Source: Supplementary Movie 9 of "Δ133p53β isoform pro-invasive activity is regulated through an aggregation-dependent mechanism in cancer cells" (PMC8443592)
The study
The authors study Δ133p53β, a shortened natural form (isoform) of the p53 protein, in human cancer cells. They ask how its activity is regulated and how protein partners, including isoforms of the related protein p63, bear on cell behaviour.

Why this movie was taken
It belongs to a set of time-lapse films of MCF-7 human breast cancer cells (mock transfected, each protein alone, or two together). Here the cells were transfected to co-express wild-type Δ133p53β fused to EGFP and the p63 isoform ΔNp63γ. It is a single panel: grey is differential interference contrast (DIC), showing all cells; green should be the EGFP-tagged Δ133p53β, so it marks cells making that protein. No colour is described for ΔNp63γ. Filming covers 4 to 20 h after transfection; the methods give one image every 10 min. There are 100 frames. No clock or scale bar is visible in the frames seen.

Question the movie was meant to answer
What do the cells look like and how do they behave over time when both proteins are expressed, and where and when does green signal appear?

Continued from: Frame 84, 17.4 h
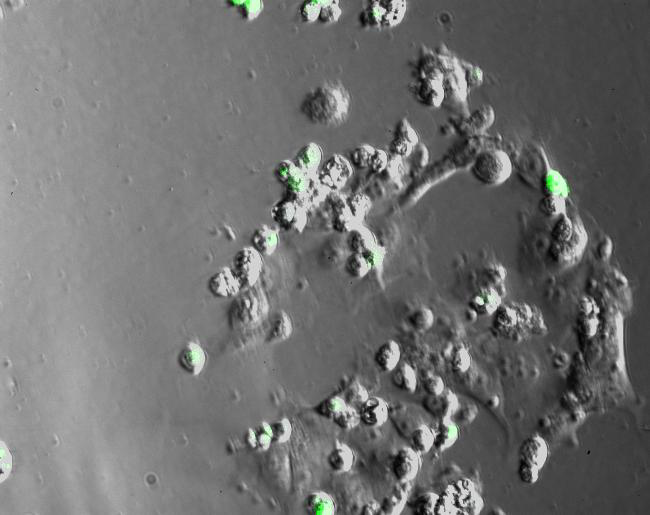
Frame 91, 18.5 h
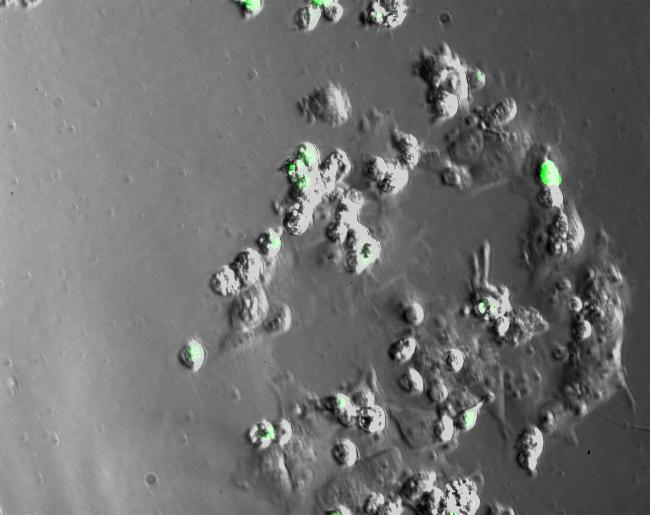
Collapse is again partly reversible: the unlabelled cell beside the brightest Δ133p53β-EGFP cell, a smooth sphere at 17.4 h, lowers by 17.6 h and is largely respread by 17.7 h. A round nucleus shows within the low, spread area by 18.5 h, so the last broad cells had not permanently given way. Regained adhesion probably explains this. Two bodies lie side by side at 17.7 h, but a second flat cell was already there before the rounding, and about half an hour from flat nucleus to respreading is short for a complete division, so mitosis is possible but not shown. Its rod-shaped neighbour instead lets go and shortens into a compact body.

The patchy expresser near the right flank, or its attached partner, gains two parallel finger-like processes by 18.2 h, which lengthen to 18.5 h. They could be new protrusions or strands still anchored as the body pulls away; either way, rounding has not ended its mechanical activity. The central expresser loses its tapered process and stays labelled.

The right flank holds its taut edge through 18.4 h, then recoils by 18.5 h, leaving a fibre on the substrate, as expected when strained adhesions fail.

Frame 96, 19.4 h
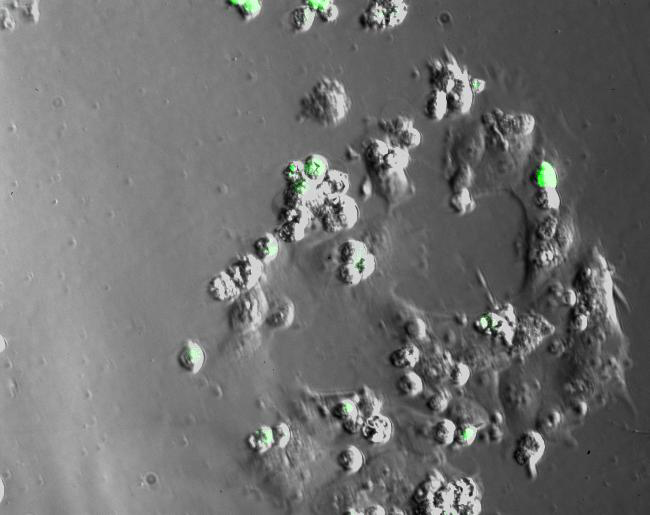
The remaining contacts sort cells into tight clusters, while low cells around the large gap stay spread under tension. The chain between the upper-left Δ133p53β-EGFP clump and the central expresser breaks by 18.7 h, and its upper members pack into the clump by 18.9 h. The central expresser is left with its closest partners in a labelled rosette that holds together. Cohesion plus contraction probably wins here because substrate grip is weak.

Around the gap, smooth concave margins sharpen from 19.0 h below the brightest expresser and along the lower border, as expected for contractile edges held between adhesions. The former rod-shaped cell stretches a tail toward its left neighbours, then loses that link by 19.4 h, while those neighbours spread a foot.

The finger-like processes thin to needles and mostly withdraw, favouring anchored strands over new protrusions. The lower-right expresser loses its pointed anchor and rounds. Established expressers that remain in view keep their signal, so none clearly ruptures; the last bright lower-edge cell has slid out of the field by 18.7 h, and its fate is unknown.

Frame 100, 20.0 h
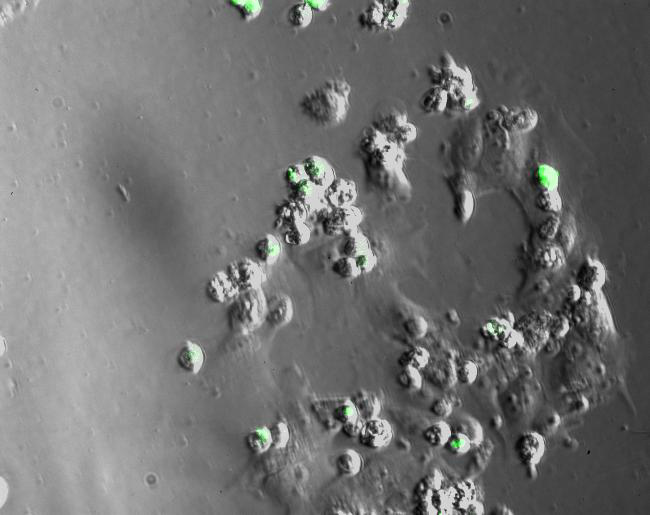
By the end of filming, the colony has become cohesive clusters beside a few cells that still hold the substrate. The labelled central rosette rejoins the upper-left clump: its nearest members reach toward each other by 19.7 h and touch by 20.0 h, so the earlier break was reversible and these cells remain adhesive to one another. The last needle beside the patchy expresser is gone by 19.5 h, and the right flank's pointed upper tip draws into a round body by 19.8–20.0 h, probably as tension outlasts its anchors. The former rod-shaped cell lengthens into a smooth spindle, while the flat cells above it and the gap's concave margin persist.

The brightest Δ133p53β-EGFP cell becomes slightly more uneven, and the lower-right expresser's signal condenses into a smaller, brighter spot as it rounds. Other expressers in view keep their signal, often as off-centre patches in rounded cells. Expression is therefore compatible with hours of survival after rounding. Unlabelled cells also contract. Rounded cells accumulate in the films of either protein alone too, whereas the mock-transfected sheet stays spread and grows, so rounding as such does not require the pair.

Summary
MCF-7 cells hold a flat sheet when cell contacts and substrate adhesion balance actomyosin tension. At 4.0 h that sheet was largely intact, with some cells already rounded or granular. Δ133p53β-EGFP became detectable cell by cell, mostly from about 5 h, as expected for uneven plasmid uptake and expression. From about 7 h, edge cells drew in lamellae and left retraction fibres. The upper-right expresser rounded at 7.9–8.2 h and the upper-left group recoiled at 9.0–9.2 h. One unlabelled cell at the lower right rounded, showed a metaphase-like band and divided by 8.5 h, so not all rounding was damage. Contraction reached the right flank at about 10.8 h and the lower interior at about 12.6 h. Slow tightening followed by sudden release suggests tension outlasting adhesions. Some cells respread, notably at 17.6–17.7 h, so rounding was partly reversible. By 20.0 h, compact clusters remained beside a few spread cells. Many expressers stayed labelled for hours; the bright lower-edge cells left the field rather than visibly losing their protein.

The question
The population changes from a mostly flat, cohesive sheet (4.0 h) to rounded, clustered cells with large gaps (10.1, 13.2, 20.0 h). EGFP appears in a minority, first clearly at the upper-left edge (5.0–6.1 h), then at the margins (6.6–7.1 h) and in the interior (10.6 h onward). Signal ranges from smooth to speckled or off-centre; speckles would fit the known tendency of Δ133p53β to aggregate [PMC7698932], but without a nuclear marker its compartment is unresolved. One expresser probably dies (10.9–11.1 h), but many labelled cells persist to 20.0 h. From 5.9 to 20.0 h, the share of the field with cell texture falls here from about 57 to 43%, only a point or two of it from a focus change. It rises in the mock film (49 to 68%), with Δ133p53β alone (44 to 49%) and with ΔNp63γ alone (59 to 67%), although rounded cells accumulate in both single-protein films. Loss of spread area is therefore strongest with both proteins, but each film is one field with its own starting density, and ΔNp63γ is invisible, so causation is not shown.

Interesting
First, cells lost substrate grip while keeping contact with one another; the central rosette rejoined the upper-left clump by 20.0 h. Integrin adhesion may fail before cadherin adhesion. The behaviour is clear, the mechanism a guess. Imaging paxillin and E-cadherin, with myosin inhibition, would test it.

Second, rounding and detectable EGFP occurred in either order: compaction came first in an interior cell (10.6 h), expression first in the central cell (14.8–15.8 h). Compaction may reveal low expression, or stress may act independently. Confidence is moderate. A volume marker, tagged ΔNp63γ and single-cell tracking would separate these.

Third, disappearance of signal had more than one meaning. A narrow upper-right cell lost it for good at 10.9–11.1 h, probably by rupture or detachment; a small rounded cell beside the right flank blinked off and on between 12.1 and 12.6 h, probably by turning or shifting focus; the lower-edge cells slid out of view (15.5–16.9 and 18.2–18.7 h), and the far-left body drifted across the field limit. Only the first is a candidate death. Z-stacks with a membrane-integrity dye and annexin V would test this; a caspase-3 reporter would not suit MCF-7 cells, which are caspase-3 deficient [PMC4096536].

